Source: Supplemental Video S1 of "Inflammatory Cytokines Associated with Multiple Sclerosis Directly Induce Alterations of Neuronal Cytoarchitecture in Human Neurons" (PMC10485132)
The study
The authors differentiate human neural stem cells, derived from the H9 embryonic stem cell line, into mixed neuronal cultures, then test how inflammatory mediators associated with multiple sclerosis affect these cells.

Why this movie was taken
It is part of the basic characterisation of the differentiated cultures; no cytokine treatment or stimulation is mentioned for it. Live cells were loaded with Fluo-4 AM, a dye whose fluorescence rises with intracellular calcium, and imaged at 37 °C and 5% CO2 on an inverted fluorescence microscope. Single panel, 512 × 512 pixels. The display is pseudocoloured; no colour key is given, but blue appears to be low signal, white higher and red highest. Recording is stated as 5 Hz for 5 min (5–10 Hz in the figure legend). The file has 209 frames, fewer than that implies, so the real interval between frames is uncertain. No clock or scale bar is printed.

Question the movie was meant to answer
Does the calcium signal in these cells change during the recording, and if so, where, and how does it compare between cells?

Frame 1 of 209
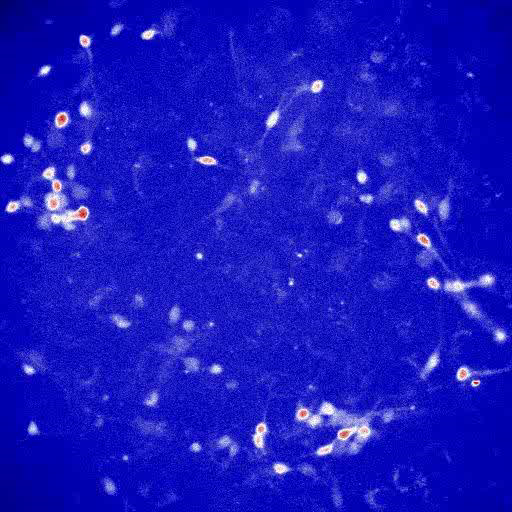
These are human neurons and companion cells differentiated from H9-derived neural stem cells, loaded with Fluo-4, which reports free calcium inside each cell. Neurons normally hold cytosolic calcium near 100 nM, with pumps in the plasma membrane and ER pushing it out or into stores. When a neuron depolarises, voltage-gated channels and some glutamate receptors let calcium in; the ER can add more through IP3 and ryanodine receptors. In other young neuronal cultures, such transients arise spontaneously, and GABA can itself be excitatory. With no stimulus mentioned here, the recording asks whether these cells generate calcium activity on their own, and whether they do so singly or together.

At this starting point the population is uneven. Small, compact cell bodies carry the strongest Fluo-4 signal, some alone and some in tight clusters, and several extend thin processes, including one pair apparently linked by a fine neurite, consistent with neuronal morphology. Between them lie fainter, broader cells, perhaps glia, progenitors or neurons below the focal plane. The brightest somata may have raised calcium, but one frame cannot separate that from heavier dye loading, a thicker rounded body or poor health. Only a rise and fall against each cell's own baseline will show activity.

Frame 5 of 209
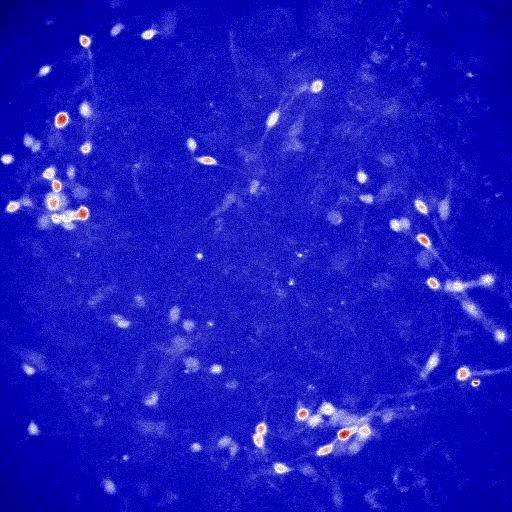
Most cells hold their calcium steady over these few frames, so pumps and leak are probably near balance in most somata, with no culture-wide burst. The clearest exception is one elongated soma in the large cluster near the lower edge. Its Fluo-4 signal climbs over about three frames and is at its peak or just past it by the end. The next elongated soma along makes a much smaller rise at the same time, while the other cells touching it barely change. Because outline and position hold, a real calcium rise is more likely than movement or a focus shift, though a return to baseline has not yet been seen.

A brief spike train opening voltage-gated channels could cause this, as could slower release from the ER; the dye cannot tell them apart. The limited spread argues against a shared wave through the cluster so far. Two other cells are just starting to rise far from it: the isolated, strongly labelled soma above the left cluster, and a small soma at the near end of the chain on the right. Several cells therefore seem able to raise calcium without a shared trigger.

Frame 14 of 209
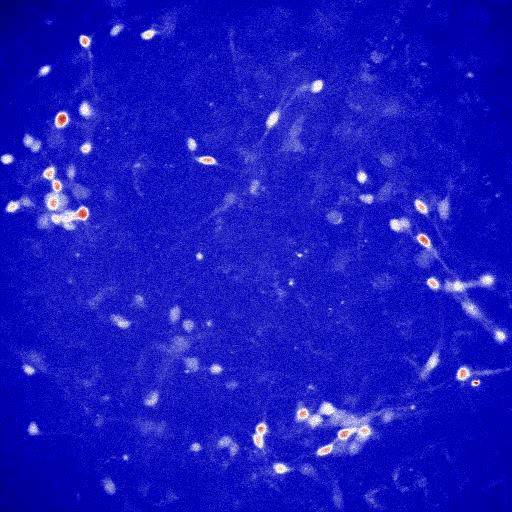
The elongated soma in the lower cluster is now clearing its calcium. Its Fluo-4 signal is still high just after the previous frame, then falls over about ten frames, completing the return that was missing earlier and supporting a real, spontaneous transient. The decline is gradual, as expected when entry or release stops and plasma-membrane pumps, sodium–calcium exchange and ER uptake remove the calcium. Dye buffering probably slows it too, and the uncertain frame interval prevents a firm decay time.

Two strongly labelled somata on the opposite side of the culture run through their own transients meanwhile. The isolated soma above the left cluster jumps within a couple of frames and then sags. The cluster soma at the end of a short bridge rises over about three frames, peaks near frame 8 and returns close to where it began. A rise in these cells while the lower one falls rules out general bleaching or a focus change as the cause.

One of the two neurite-linked cells in the upper half dims steadily while its partner stays nearly level, and a small soma on the right begins to clear its early rise. Several cells are therefore active, each on its own schedule.

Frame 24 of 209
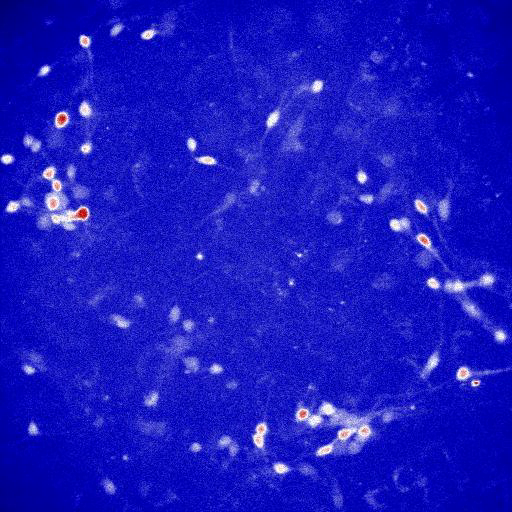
Calcium is now shifting in different directions in different cells, as expected if each cell runs its own balance of entry and clearance. In the cluster at the left edge, the soma at the end of the bridge starts a second, larger rise near frame 19, about a dozen frames after its first, and is at its peak as the interval ends. The bridge brightens only slightly. It may be a proximal process sharing the rise, though glare from the soma could contribute. Most other somata in the cluster change little, so there is no sign of a wave.

The isolated soma above this cluster also repeats: another abrupt jump near frame 18, followed by slow decay. Repeated steep rises with slow falls fit brief bursts of spikes or of ER release, each followed by pumping.

The small soma at the near end of the right-hand chain and the spindle-shaped cell in the upper half both dim gradually, clearing the small rises they made earlier. The soma touching the spindle drifts slightly upward instead. The elongated soma in the lower cluster stays at rest. Nothing yet suggests synchronised network firing.

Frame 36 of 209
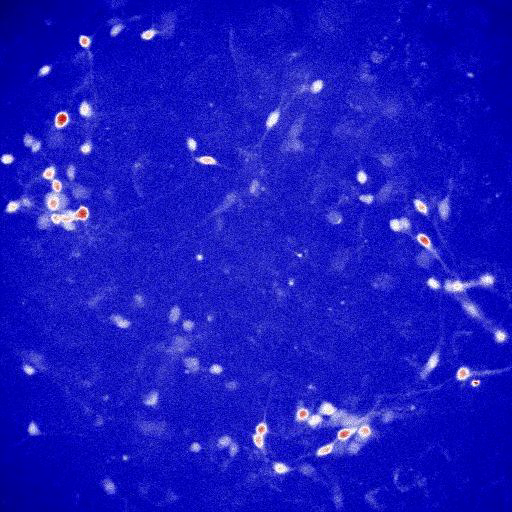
The elongated soma in the lower cluster fires again, probably through brief channel entry or store release. It rises steeply from rest over about four frames, peaks near frame 31 as strongly as in its first transient, and is falling by the end. Its close neighbours stay level. Near this cluster, the upper soma of a touching pair climbs more slowly, with no matching change in its partner, and the isolated soma above the left cluster makes a third abrupt jump.

In the left cluster, the bridge-end soma clears calcium for most of the interval while Fluo-4 brightens along the bridge. That opposite timing weakens my earlier suggestion of glare from the soma. Calcium entering a process separately could produce it, as could a separate cell lying there. The soma turns upward again only in the last frame.

The spindle-shaped cell in the upper half rises quickly near frame 26, then returns close to its starting level while the soma beside it barely changes. This complete rise and fall shows that its earlier dimming was recovery rather than simple bleaching. The staggered timing favours cell-specific activity over a network burst.

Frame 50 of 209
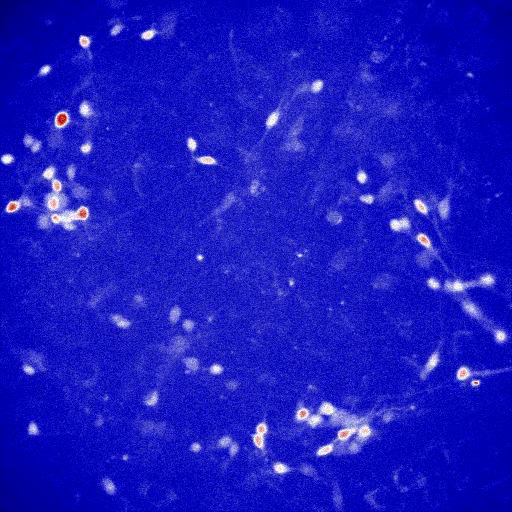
Both neurons of the upper-half pair have probably fired, with calcium entering a long, thin neurite that reaches toward the left cluster. The neurite is barely detectable at first, then near frame 38 Fluo-4 brightens along its length within about a frame, peaks near 40 and fades over several frames. The spindle cell and the soma touching it rise together with it by similar amounts, and both decline more slowly. Near-simultaneous brightening over that distance fits action potentials opening voltage-gated channels better than calcium diffusing from a soma, and the neurite's high surface-to-volume ratio would help it clear faster. It runs from where the two cells meet, so either could be its source.

In the left cluster, the outermost soma rises steeply from frame 37 and stays high, and the bridge-end soma and its bridge rise from frame 36, then clear. Onsets within three frames could reflect shared input, but no contact is visible and both cluster cells start before the neurite lights, so coincidence remains possible. The elongated soma in the lower cluster makes another rise near frame 42, and most other cells do not join, so activity is still local.

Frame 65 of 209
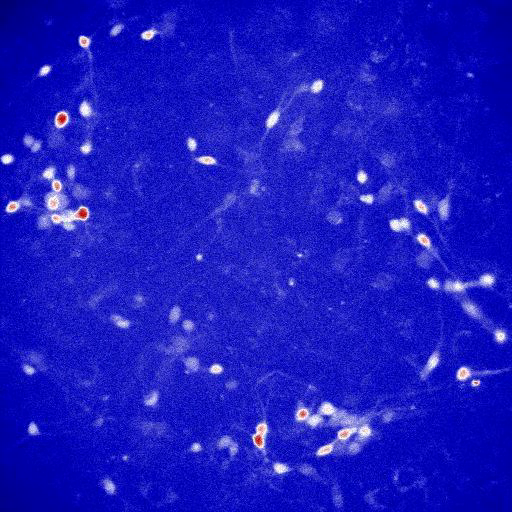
A neuron in the touching pair beside the lower cluster has probably just fired. The pair's lower soma holds fairly steady, then its Fluo-4 signal climbs steeply from about frame 60 and is still rising, while its partner gains only slightly. A thin, looping process above the pair becomes visible at the same time. Voltage-gated entry in soma and axon would produce this. Fine structure elsewhere does not sharpen to match, so a focus shift is an unlikely cause, but the loop's origin from this soma is not proven.

In the left cluster, the bridge-end soma falls, then rises again and stays high while the bridge fades, so this cell is repeatedly active. The outermost soma holds its calcium on a plateau until about frame 60, then begins clearing it. These opposite trends weaken the idea of shared synaptic drive.

The elongated soma in the lower cluster makes another clear transient, peaking near frame 53 with most of its earlier size and without recruiting its neighbours. The spindle cell also makes a small rise and fall alone near frame 58. A few scattered somata near the top of the culture step upward around frame 64, but in a field with this many active cells such overlap can arise by chance.

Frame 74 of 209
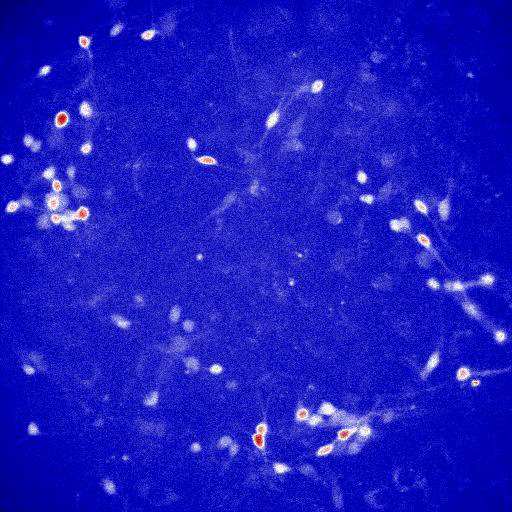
The spindle-shaped neuron in the upper half has probably begun firing again. Its Fluo-4 signal stays flat for most of the interval, then climbs in the last few frames, while the soma touching it barely changes. The long neurite toward the left cluster stays dark. A rise in the spindle alone, without that neurite, suggests that the neurite does not belong to the spindle, and that the companion soma is the better candidate.

In the lower pair, the soma reaches its peak near frame 70 and is only starting to fall, but the looping process above it peaks by about frame 68 and fades. Faster clearance in a thin axon would explain this. The upper soma of the pair has meanwhile risen a little and stays up. This gain is small beside its partner's, and could be weak coupling, shared input or its own slow activity, since it has risen alone before.

The left cluster's bridge-end soma steadily clears calcium, and its bridge stays dim. The outermost soma is also returning toward rest. The elongated soma in the lower cluster rises again as a nearby strongly labelled soma dims. Cells are repeatedly active, mostly on separate schedules.

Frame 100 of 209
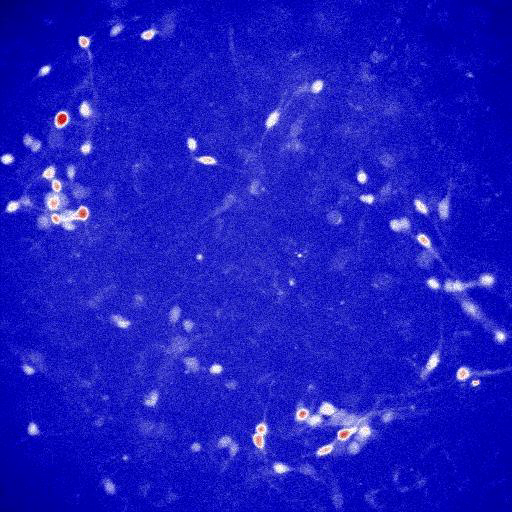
In the left cluster, the bridge and the somata at its two ends raise calcium within a few frames of each other, which hints that activity may pass between cells. The order runs toward the bridge-end soma: the far soma is already climbing from about frame 72, the bridge brightens near 77, and the bridge-end soma reverses its decline only near 80. The bridge-end soma peaks at 83 and clears quickly, while the far soma stays high until about 90. Another soma at the top of the cluster starts rising near 82. Synaptic excitation, gap junctions or shared input could link them, but the bridge-end soma has cycled throughout and rises again near 98 with no matching change in the bridge, so coincidence remains possible.

The spindle-shaped neuron loses calcium, makes another clear rise near frames 88–95, then falls. Neither the soma touching it nor the long neurite toward the left cluster follows, so this activity stays in the spindle.

In the lower pair, the soma that jumped has largely cleared its calcium, completing a slow transient, and its partner loses its small gain later. The elongated soma in the lower cluster cycles again. There is still no culture-wide burst.

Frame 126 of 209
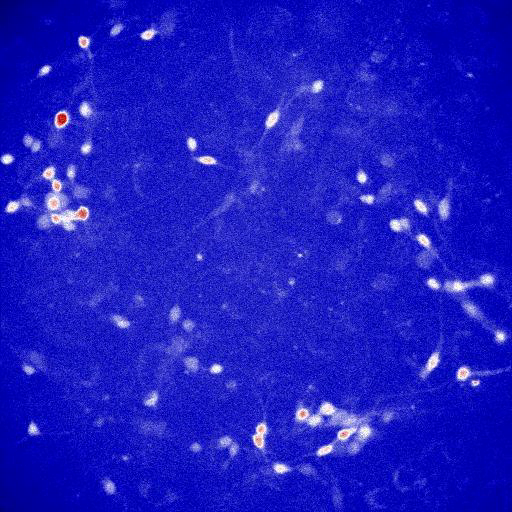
The outermost soma of the left cluster fires again. Its Fluo-4 signal climbs over about four frames from frame 110, peaks near 114 at roughly half the size of its first rise, and returns almost to rest. This time there is no plateau, so entry or store release was probably shorter. The cluster's bridge-end soma falls to a low near frame 113 and then recovers, partly after this peak. The far soma at the bridge's other end shows no matching peak, so the case for transmission along the bridge remains weak.

In the lower cluster, the elongated soma continues to cycle, with smaller rises that end in a fall. The strongly labelled cell in the right-hand chain loses calcium mainly at the end, and the lower soma of the neighbouring pair keeps clearing slowly. A soma just below that pair makes a small rise near frame 118.

Late on, three separate neurons rise within about four frames: the spindle cell, one of the two neurite-linked cells in the upper half, and a soma at the branch point of the right-hand chain. Nearby cells and fine structure stay constant, so focus is unlikely. They do not touch, and so small a coincidence could be chance.

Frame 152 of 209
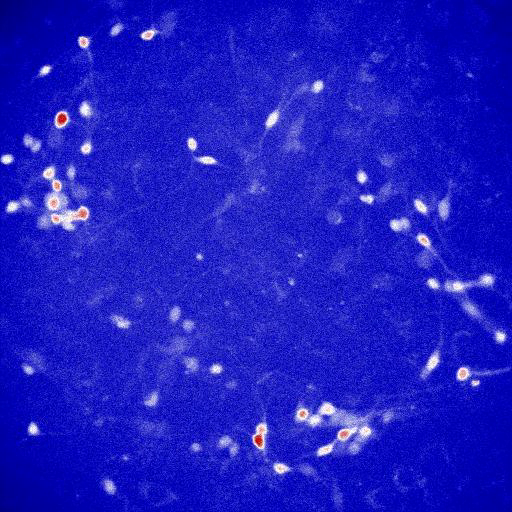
The upper-half pair has probably fired in sequence. The spindle cell rises first, near frame 133, and is already past its peak when the soma touching it climbs from about 136. Fluo-4 lights the long neurite toward the left cluster along with this companion, peaking near 139, and then fades over several frames while the companion keeps some of its gain. The neurite follows the companion rather than the spindle, so it more likely belongs to the companion. Excitation of the companion by the spindle would explain the delay, but coincidence is not excluded.

Later, the lower soma of the pair beside the lower cluster rises steeply again from about frame 143 and is still near its top as its looping process passes its peak. This second pairing strengthens the case that the loop is this cell's axon. Spikes would load both compartments, with the thin axon clearing calcium faster while the soma accumulates it. The touching partner shows no matching jump, but a soma just below the pair rises near frames 146–148, so a link to that cell is possible. It was flat during the earlier large event, and had risen alone near frame 129, so the link is uncertain. Neither event visibly recruits the clusters.

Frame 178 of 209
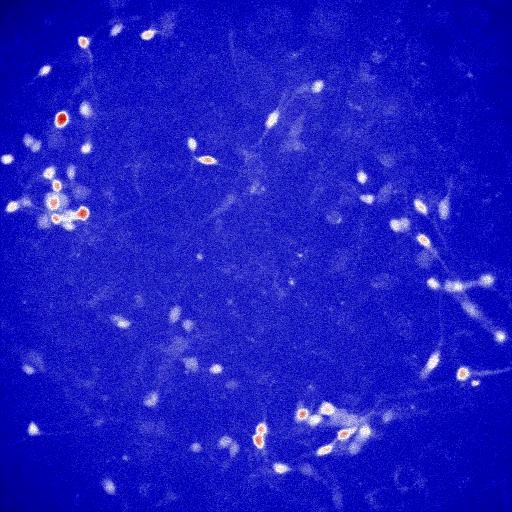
The lower soma of the pair beside the lower cluster is now clearing its second large calcium load. Its Fluo-4 signal stays near its peak for the first few frames, then falls smoothly, ending still slightly above its level before the jump. The looping process fades first, and is barely traceable while the soma is still strongly labelled. That order repeats the earlier event and fits a thin axon with a high surface-to-volume ratio emptying quickly, while the bulkier soma relies on slower extrusion and ER uptake, probably prolonged by dye buffering. Its touching partner hardly changes. The soma just below the pair clears its rise, then makes a smaller one alone near frame 175.

The left cluster's outermost soma makes a third transient, rising from about frame 160, peaking near 163 and fading, again on its own. The bridge-end soma rises and falls once together with its bridge, then starts upward again, with no matching rise at the bridge's other end. In the upper-half pair, the spindle cell makes three brief rises, the last at the end of the interval, while its companion only declines and the long neurite stays dark. Spindle activity is therefore not enough to drive the companion each time. There is no network burst.

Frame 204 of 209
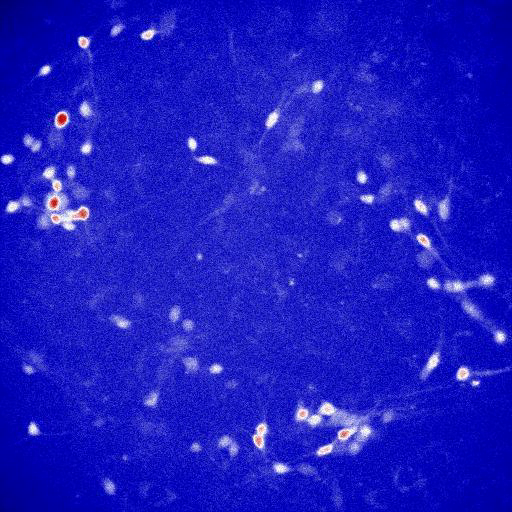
A soma in the middle of the left cluster has probably fired a spike burst or released stored calcium. Its Fluo-4 signal is flat until about frame 184, climbs steeply over six frames, and then stays high with only a slight sag. Such a fast rise and slow fall suggests a brief entry or release phase, with extrusion and ER uptake lagging behind, although sustained firing could also hold the plateau. The soma just above it and the one at the bridge's far end show no matching jump, so touching cells are again not recruited.

The bridge-end soma rises to a broad peak near frame 183, then slips. The bridge beside it brightens weakly and briefly at the end without a consistent relation to the soma. Earlier the two have moved both together and in opposition, so the bridge may be a process with partly separate calcium dynamics, or may overlap another cell.

The spindle-shaped neuron clears its small rise early and stays low, the longest quiet stretch it has shown, while its companion is steady. The elongated soma in the lower cluster continues to cycle, but with small rises. Activity remains spontaneous and cell-specific, without a network burst.

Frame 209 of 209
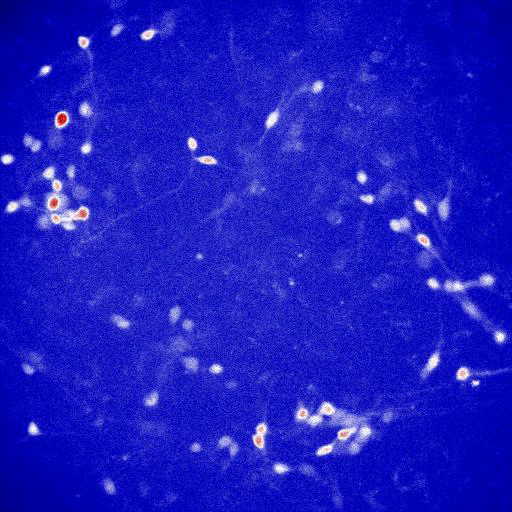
The two touching neurons in the upper-half pair have probably fired one after the other. The spindle cell leads after its quiet period: its Fluo-4 signal climbs over the first few frames as a thin process on its far side, pointing toward the centre of the culture, becomes faintly clearer. The long neurite toward the left cluster then lights along most of its length within about a frame, and the companion soma rises with it. This is the same order as in the previous paired event, and again the neurite follows the companion, which remains its likelier source. Spikes in the spindle could have excited its companion, but shared input or coincidence remains possible, since the spindle has also risen many times alone.

In the left cluster, the middle soma stays high with a slow decline, consistent with slow clearance, and no left-cluster soma jumps as the neurite lights. If the neurite contacts that cluster, its firing does not visibly recruit it here. The recording ends with repeated, local calcium activity, apparently spontaneous, and no culture-wide burst.

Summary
These H9-derived neurons set cytosolic calcium by balancing entry and ER release against pumps, exchange and ER uptake. Fluo-4 reports that balance but not the source; in another human neural stem-cell line, spontaneous transients needed both outside calcium and stores (PMC5671755). Times are frame numbers because the interval is uncertain. Roughly a third to a half of about 75 measurable cells rose above noise, and several did so repeatedly. The elongated soma of the lower cluster cycled throughout, about every dozen frames but irregularly, with rises shrinking later. The left cluster's bridge-end soma rose about ten times, and the isolated soma above it jumped near 6, 18 and 33. The outermost left soma rose near 37, 110 and 160. The upper-half spindle cell rose about twelve times; its companion and the long neurite lit only near 38–40, 136–140 and 208. The lower soma of the pair beside the lower cluster jumped near 60–67 and 143–153. A middle left soma rose at 185–190 and stayed high. The cells never fired together as one network.

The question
Calcium signal does change, apparently spontaneously, in somata and some neurites. Cells differ in pattern: frequent irregular cycling, a few isolated transients, one late rise with a plateau, or steady signal. The largest number of cells starting to rise within five frames was no greater than independent timing would give, so there is no evidence of a network burst, although links between a few cells remain possible. Rises while other cells fall, with steady focus and position, exclude bleaching or focus as the main cause. Comparison is only partial: the uncalibrated display compresses strong signals, and without a known interval, rates per minute, true amplitudes and resting levels cannot be given. Small slow declines may be bleaching. Dye effects are not excluded, since Fluo-4 loading itself induced calcium spikes in rat suprachiasmatic neurons (PMC2835761); a genetically encoded indicator would test this.

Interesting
First, all three companion rises came with or within about five frames after a spindle rise, with the spindle clearly leading in the last two. This could be a synaptic connection that works only sometimes. Confidence is low to moderate, because the spindle rose about nine times without its companion and three matches could be chance. Paired patch recording, with glutamate or GABA receptor blockers, would test it.

Second, the looping process cleared before its probable parent soma twice (65–74 and 149–178). A thin axon's high surface-to-volume ratio could explain this. Confidence is moderate, since the loop's origin is unproven. Dye-filling one cell, faster imaging, and tetrodotoxin or calcium-channel blockers would test it.

Third, the isolated soma above the left cluster made three abrupt jumps with slow decays, then stayed high from about frame 40 with only brief dips. Its transients may have become too frequent to clear between them, or it may be failing to clear calcium because of stress. Confidence is low, because its signal lies near the top of the display, which could hide further rises. Ratiometric imaging with a viability dye, then tetrodotoxin, would separate these.

